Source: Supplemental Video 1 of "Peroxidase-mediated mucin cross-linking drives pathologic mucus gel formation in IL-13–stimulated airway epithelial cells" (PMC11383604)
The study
The authors grow human tracheal epithelial cells from organ donors at air-liquid interface, with or without IL-13, and measure the mechanics of the secreted mucus in place by pulling a magnetic microwire (about 25 µm diameter, 5.3 mm long) placed on the mucus surface.

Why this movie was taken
It is a check of the method, made in one control (no IL-13) culture with the focus on the cell layer. Left: brightfield, the channel used to locate the microwire. Right: CellMask deep red, a plasma membrane stain (647 nm), in grey. The two panels do not appear to show the same field; whether they were recorded together is not stated. Cilia beating was temporarily inhibited with cinnamaldehyde in the rheology protocol. In that protocol, a constant magnetic force is on for 10 s and off for 20 s, twice in 1 min, with a picture every 500 ms (20× objective). No clock or scale bar is visible in the frames supplied.

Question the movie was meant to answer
How does the epithelial cell layer behave while force is applied to, and removed from, the wire on the mucus above it?

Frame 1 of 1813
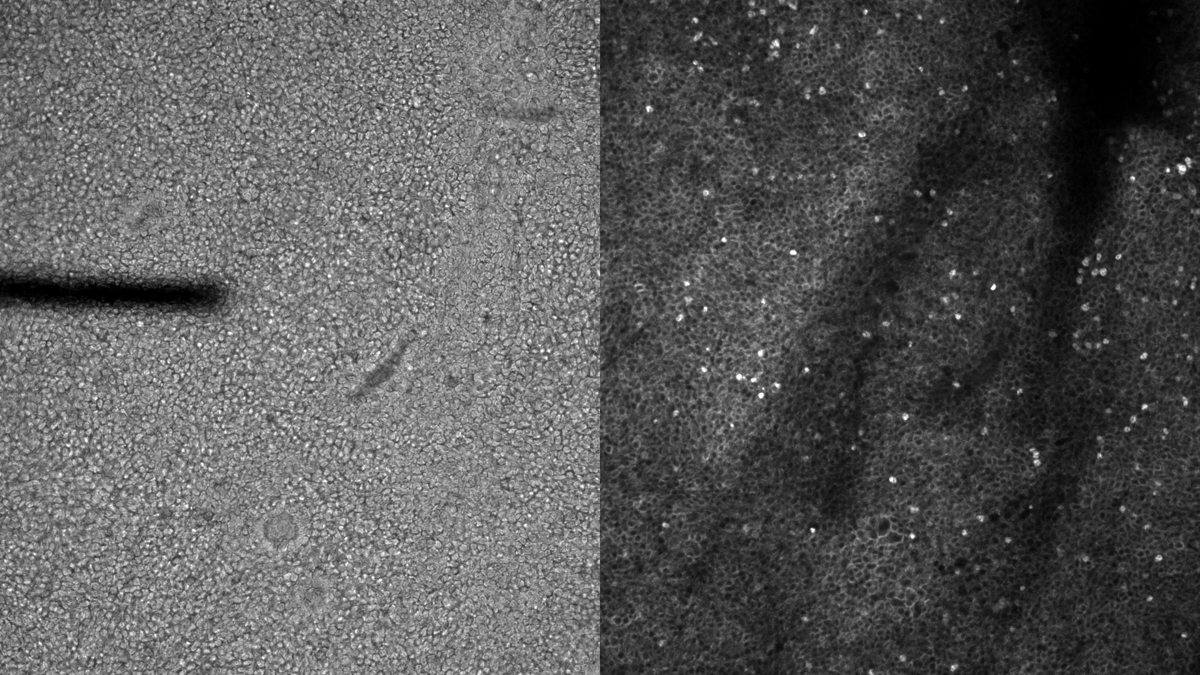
The airway epithelium here is a confluent, pseudostratified sheet in which ciliated and secretory cells are sealed together by apical junctions, and basal cells hold it to the porous support. Secretory cells release the mucins MUC5B and MUC5AC, which swell into a viscoelastic gel over a thin periciliary layer. In the airway, beating cilia push this gel along; cinnamaldehyde has probably stopped them here, so that the magnet would be the main driver of motion.

The test is where the deformation goes. Pulling the wire shears the mucus, which should stretch elastically, creep viscously and partly recoil on release. If the cells also shift, the measured compliance would include tissue as well as gel.

At the start, the sheet is intact: brightfield shows tightly packed cell outlines right up to the wire, whose end is blurred because it rests on mucus above the focused cells. CellMask traces closed polygonal membranes that match the brightfield cell pattern position for position, so both panels show the same sheet and the stain also reveals the cells hidden under the wire. There is a patch of wider cells, and scattered brightly stained ones, possibly dying or shed cells that take up more dye. Membranes stay resolved through much of the dark bands in the stain, so these probably reflect limited dye access or blocked light more than folds out of focus. One frame cannot show whether force is on; it sets the reference positions of wire and cells.

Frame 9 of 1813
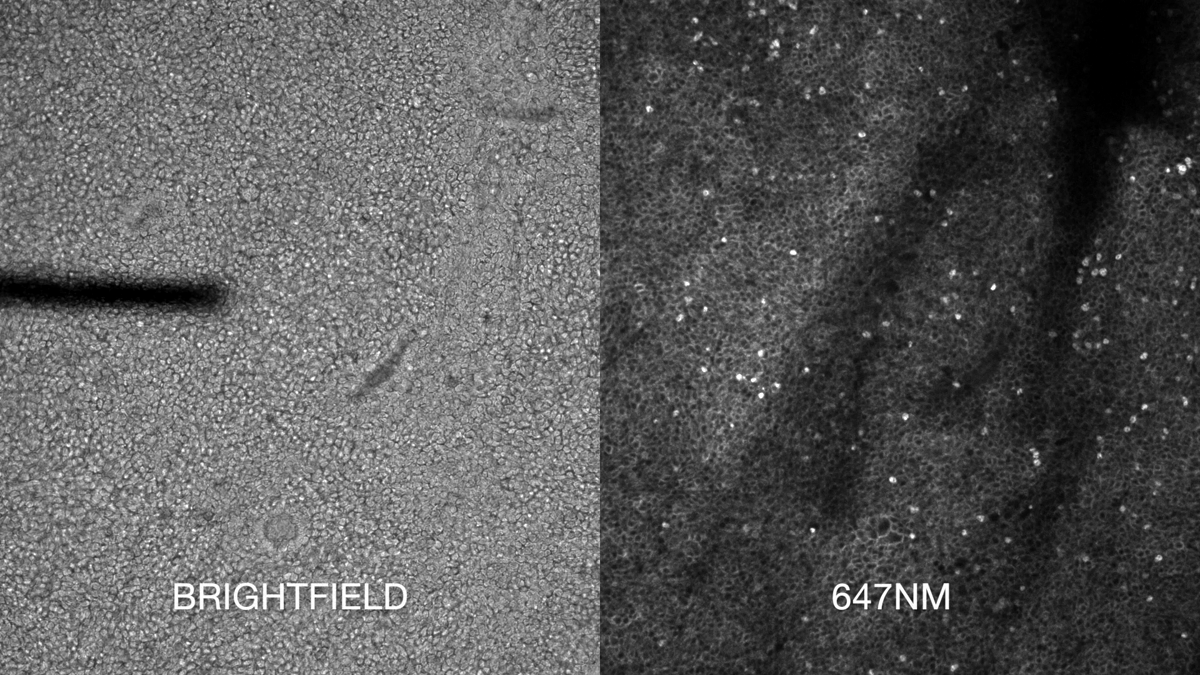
The epithelium and the mucus-borne wire show no visible change: the wire tip stays over the same cells, and the CellMask-outlined membranes, including the patch of wider cells and the brightly stained cells, keep their shapes and neighbours. Only the channel labels have appeared.

This says nothing yet about how the tissue resists force. If the movie plays the 1 min protocol at about real speed, these frames cover roughly a quarter of a second, less than the 500 ms between pictures, and both panels still show the same picture. Stillness here therefore cannot show that cilia are stopped, that the magnet is off, or that the cells resist a load. A gel under a newly applied force should show a quick elastic displacement of the wire followed by slower creep, so the informative comparison is whether the cells beneath the wire hold these same positions if it moves.

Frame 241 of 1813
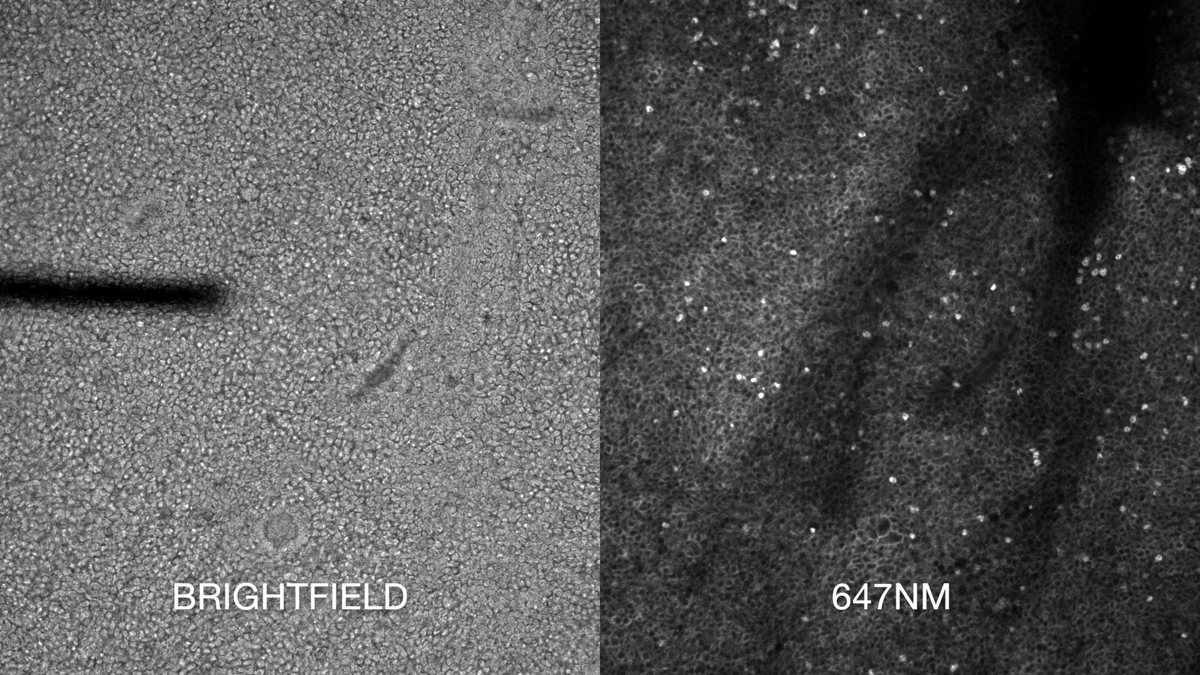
The epithelium and mucus stay at mechanical rest: the wire tip keeps its place over the same cells, and the CellMask-stained membranes keep their outlines and neighbours. If the movie spans the 1 min protocol at about real speed, this interval lasts nearly 8 s, or about 15 pictures, so the stillness is more informative than before.

A soft gel under steady force should creep over seconds. With no creep visible, the magnet is probably still off, although a force too weak to move the wire visibly would look the same. The wire also does not drift or jitter, so nothing is visibly transporting the mucus, as expected if cinnamaldehyde has stopped the cilia. The brightly stained cells stay put too, so they are probably held in the sheet or stuck to it rather than floating free.

This gives a stable baseline without visible tissue drift, but it does not yet test how the cells respond to load.

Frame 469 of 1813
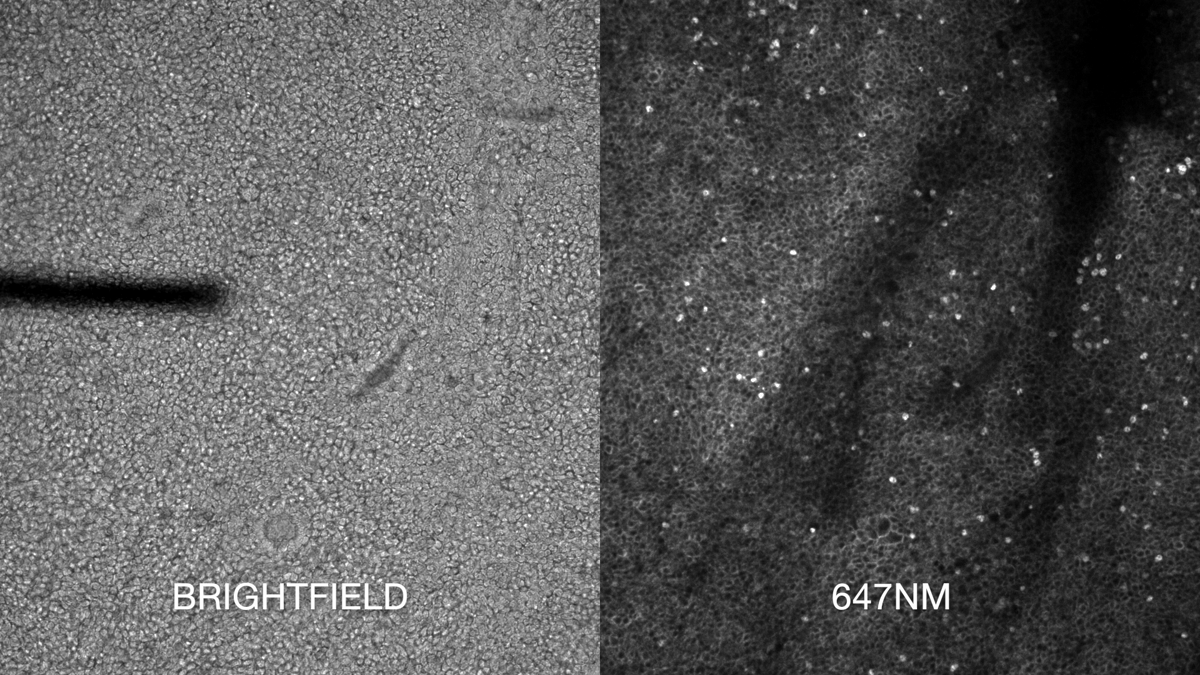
The epithelium and the mucus above it still show no visible deformation: the wire tip holds its place over the same cells to within about 0.2 µm, taking the wire's 25 µm width as a ruler, and the CellMask-stained membranes and brightly stained cells keep their positions.

If the movie plays the 1 min protocol at real speed, this interval runs from about 8 to 16 s. A 10 s pulse starting at the first frame would have ended within it, and the stretched gel should then have recoiled. Neither creep nor recoil appears, so the magnet has probably been off throughout and the gel is unloaded. A force too weak to move the wire by a few tenths of a micrometre would look the same.

The steady wire also fits cilia that no longer transport the mucus. The cells' stillness fits a sheet held by its junctions and basal attachment to the support, but without wire motion it does not show that they resist the load.

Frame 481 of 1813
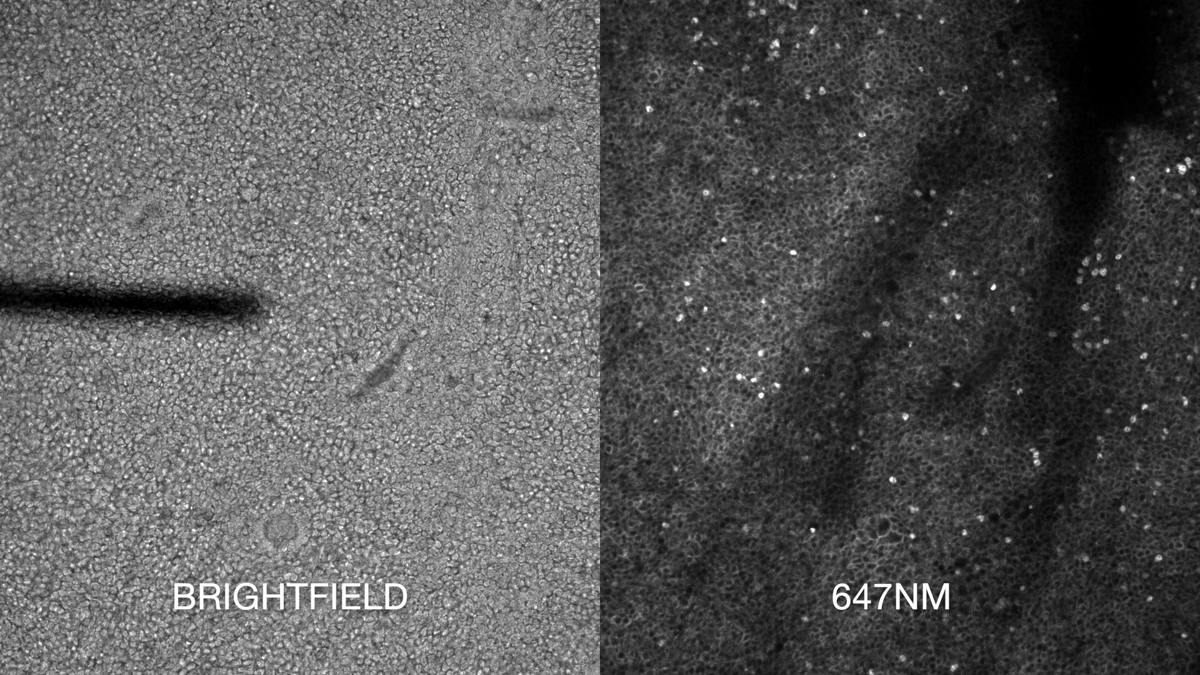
The mucus gel is now deforming, almost certainly because the magnet has switched on. The wire jumps about 28 µm tip-first along its axis, slightly more than its own width, and about 7 µm sideways, after no visible movement before. It also tilts by a fraction of a degree; in a 5.3 mm wire that is enough to account for the sideways part as pivoting about its middle.

The cells do not follow. Brightfield cell outlines keep their places while the wire tip comes to lie over different cells. CellMask shows the same sheet, including the cells hidden beneath the wire, and these stay put to within about 0.1 µm. Nearly all the visible displacement is therefore taken up above the focused cell layer, by shear in the mucus or slip at its surface or base. Faint brightfield shading changes over stationary cells near the wire, and in a few spots up to about 200 µm away, probably because mucus moving above them bends the light. This favours the gel itself moving over the wire merely sliding on it. Junctions and basal attachment probably keep the sheet in place.

The jump takes about 0.4 s or less, within one 500 ms picture interval. It fits the fast elastic step of a gel, but viscous flow or slip could contribute. Later creep, and recoil on release, would separate these.

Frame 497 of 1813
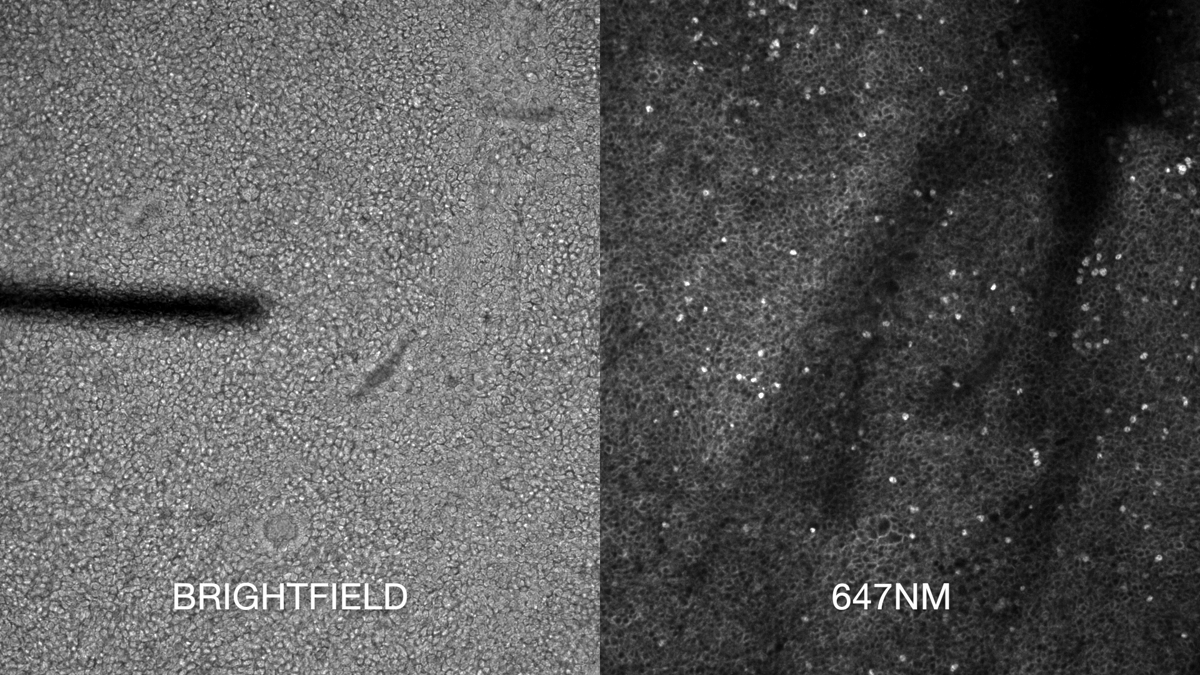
The mucus is still deforming, but much more slowly. The wire advances only about 2.4 µm further, moving nearly as far sideways as tip-first, over about 0.5 s, compared with slightly more than its own width in the jump before. A large fast step followed by slower motion in the same general direction is what a viscoelastic gel under a held load should show: the mucin network stretches first, then creeps as entanglements and weaker links rearrange and fluid drags through the mesh. This interval holds only about one picture, so a magnet still ramping up, or the wire slipping on the gel, could look the same.

The epithelium again does not follow. Cell outlines and the round landmark, about 180 µm to the side of the wire, keep their positions, and CellMask-stained membranes are unchanged, including those beneath the wire, so the added movement is also taken up above the focused cells. Continued slowing would support creep, while recoil on release would show how much of the deformation was elastic.

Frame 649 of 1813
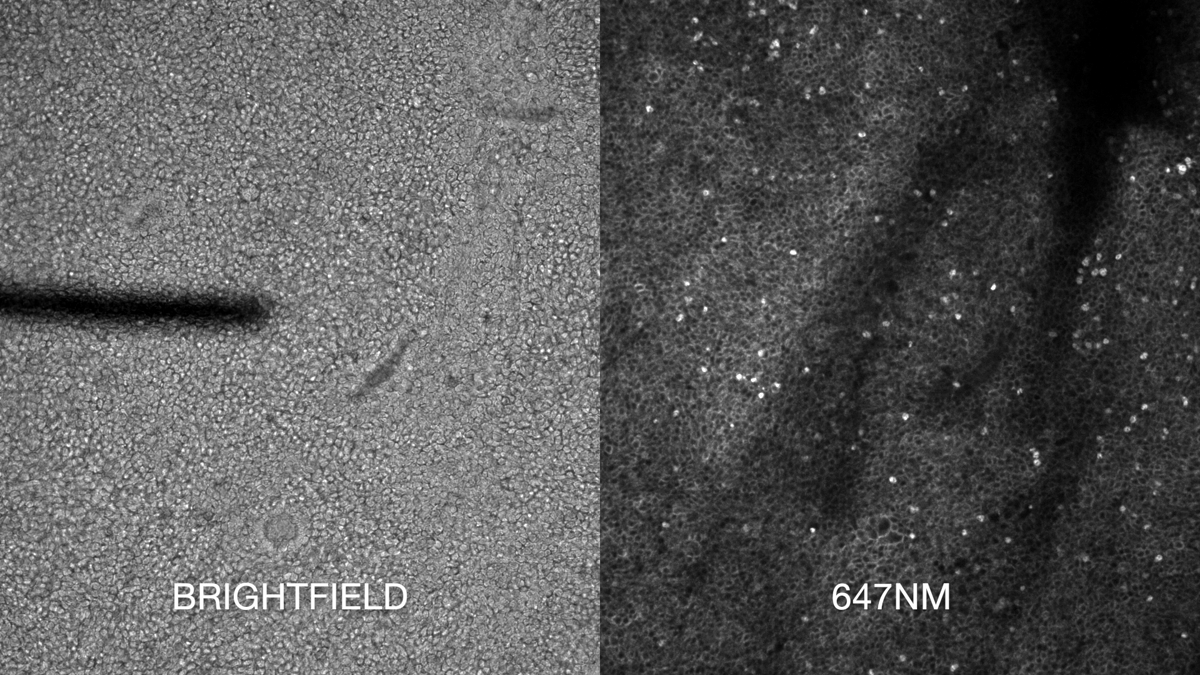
The mucus is creeping under a load that is probably still on. The wire advances about 4.6 µm further over about 5 s, roughly 4 µm tip-first and 2.5 µm sideways. It moved 2.4 µm in the half second before, so the mean speed has fallen about five-fold, to about 0.9 µm per second. There is no backward movement, consistent with being about halfway through a 10 s pulse.

This sustained slowing strengthens the creep reading and makes a magnet still ramping up less likely. Faint brightfield shading also goes on changing over still cells as far as about 200 µm from the wire, so mucus well away from it is probably creeping too, which weakens simple slip of the wire. Probably the mucin network now carries most of the force elastically, while entanglements rearrange and fluid drains through the mesh, adding a little strain. The large sideways share suggests that the long wire is also slowly pivoting.

The epithelium does not creep with the gel: cell outlines beside the wire and the distant round landmark keep their places even under seconds of load. A tissue slowly yielding should have drifted by now. CellMask-stained membranes under the wire are likewise unchanged. Release remains the test of elastic recoil.

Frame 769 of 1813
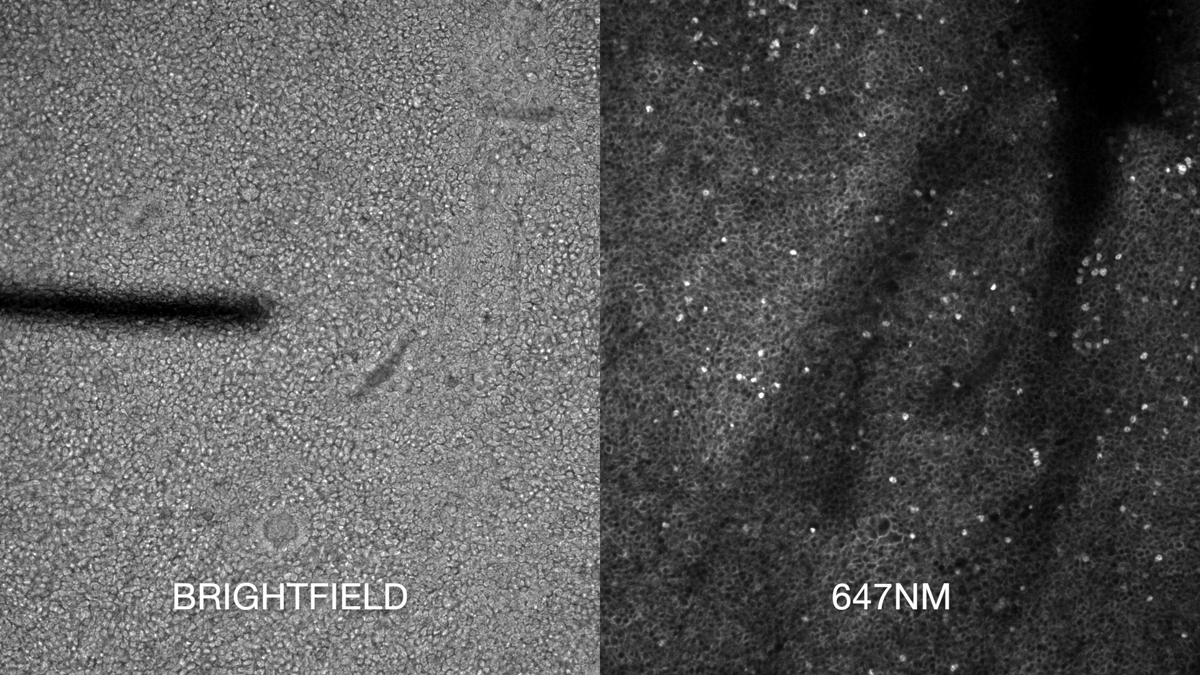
The mucus is still creeping, but so slowly that its deformation is nearly steady. The wire advances about 0.8 µm over some 4 s, or 0.2 µm per second, after about 0.9 µm per second in the previous 5 s. The absence of recoil shows that the magnet is probably still on, near the end of a 10 s pulse. The total displacement is now about 36 µm, of which the first fast step made up about four-fifths.

A purely viscous layer, or a wire slipping freely, should keep moving at a steady rate under constant force. The continuous slowing therefore favours a gel behaving mainly as a soft solid on this timescale: entangled and cross-linked mucins probably balance most of the pull while a little rearrangement continues. The smooth residual creep also makes a wire that has simply snagged less likely.

The epithelium stays still: cell outlines, the distant round landmark and the CellMask-stained membranes, including those under the wire, hold their positions, so no delayed tissue yielding is visible after nearly 10 s of load. Recoil on release would show whether the strain was stored elastically.

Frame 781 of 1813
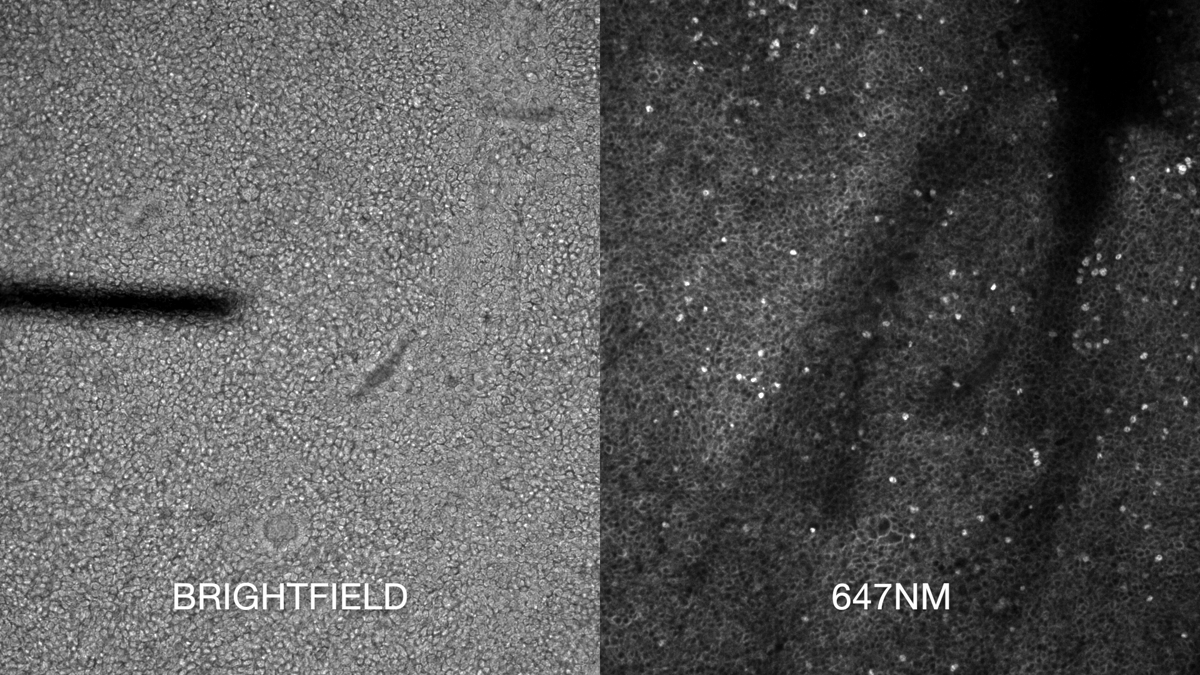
The mucus gel is recoiling elastically, almost certainly because the magnet has switched off. The wire pulls back about 25 µm along its axis, close to its own width, and 4 to 5 µm sideways within about 0.4 s. This reverses the direction of loading; it is similar to the initial fast step and returns about 70% of the total stretch. Loading and release are about 300 frames apart, or 10 s, matching the protocol.

Stretched mucin strands and their entanglements probably stored the energy that now drives the wire back. Free slip or purely viscous flow would leave the wire where the force left it, so most of the fast displacement was recoverable strain, although surface tension around the wire could add some restoring force. The faint shading over cells beside the wire also partly reverts, as expected if the mucus above them is springing back. Whether the crept part also recovers needs later frames.

The epithelium does not spring back with the gel: cell outlines around the tip, the distant round landmark and the CellMask-stained membranes, including those beneath the wire, stay in place. The visible recoil therefore arises above the focused cells, not from the tissue.

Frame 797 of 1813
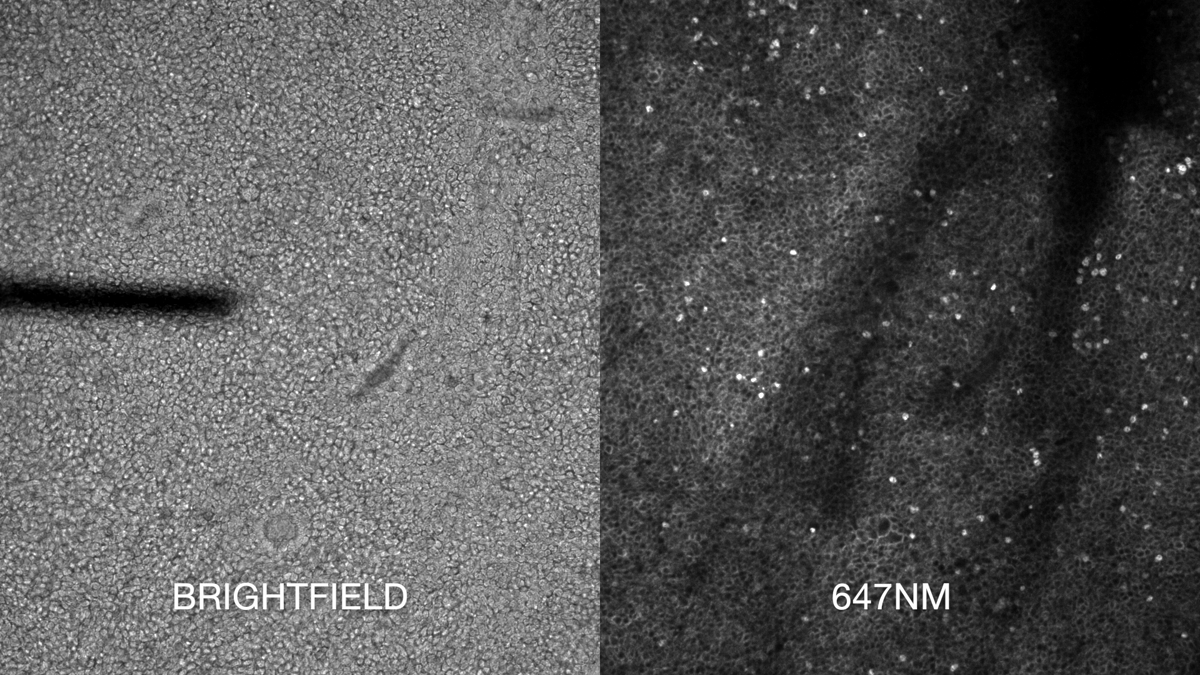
The mucus gel is still recovering, but much more slowly. The wire slides back only about 2.6 µm, as far sideways as along its axis, over about 0.5 s, after springing back by nearly its own width just before. This mirrors loading, where a fast step gave way to creep. With the force probably off, the mucin network is likely relaxing against its own viscous drag as fluid moves back through the mesh and strained entanglements rearrange.

This delayed return suggests that at least some of the slow deformation was stored rather than lost to flow or slip. This interval holds only about one picture, though, so a magnet still ramping down or the tail of the fast recoil could look the same.

The epithelium again takes no part: cell outlines near the tip, the distant round landmark and the CellMask-stained membranes keep their positions. How close the wire comes to its starting place will show how much strain is permanent.

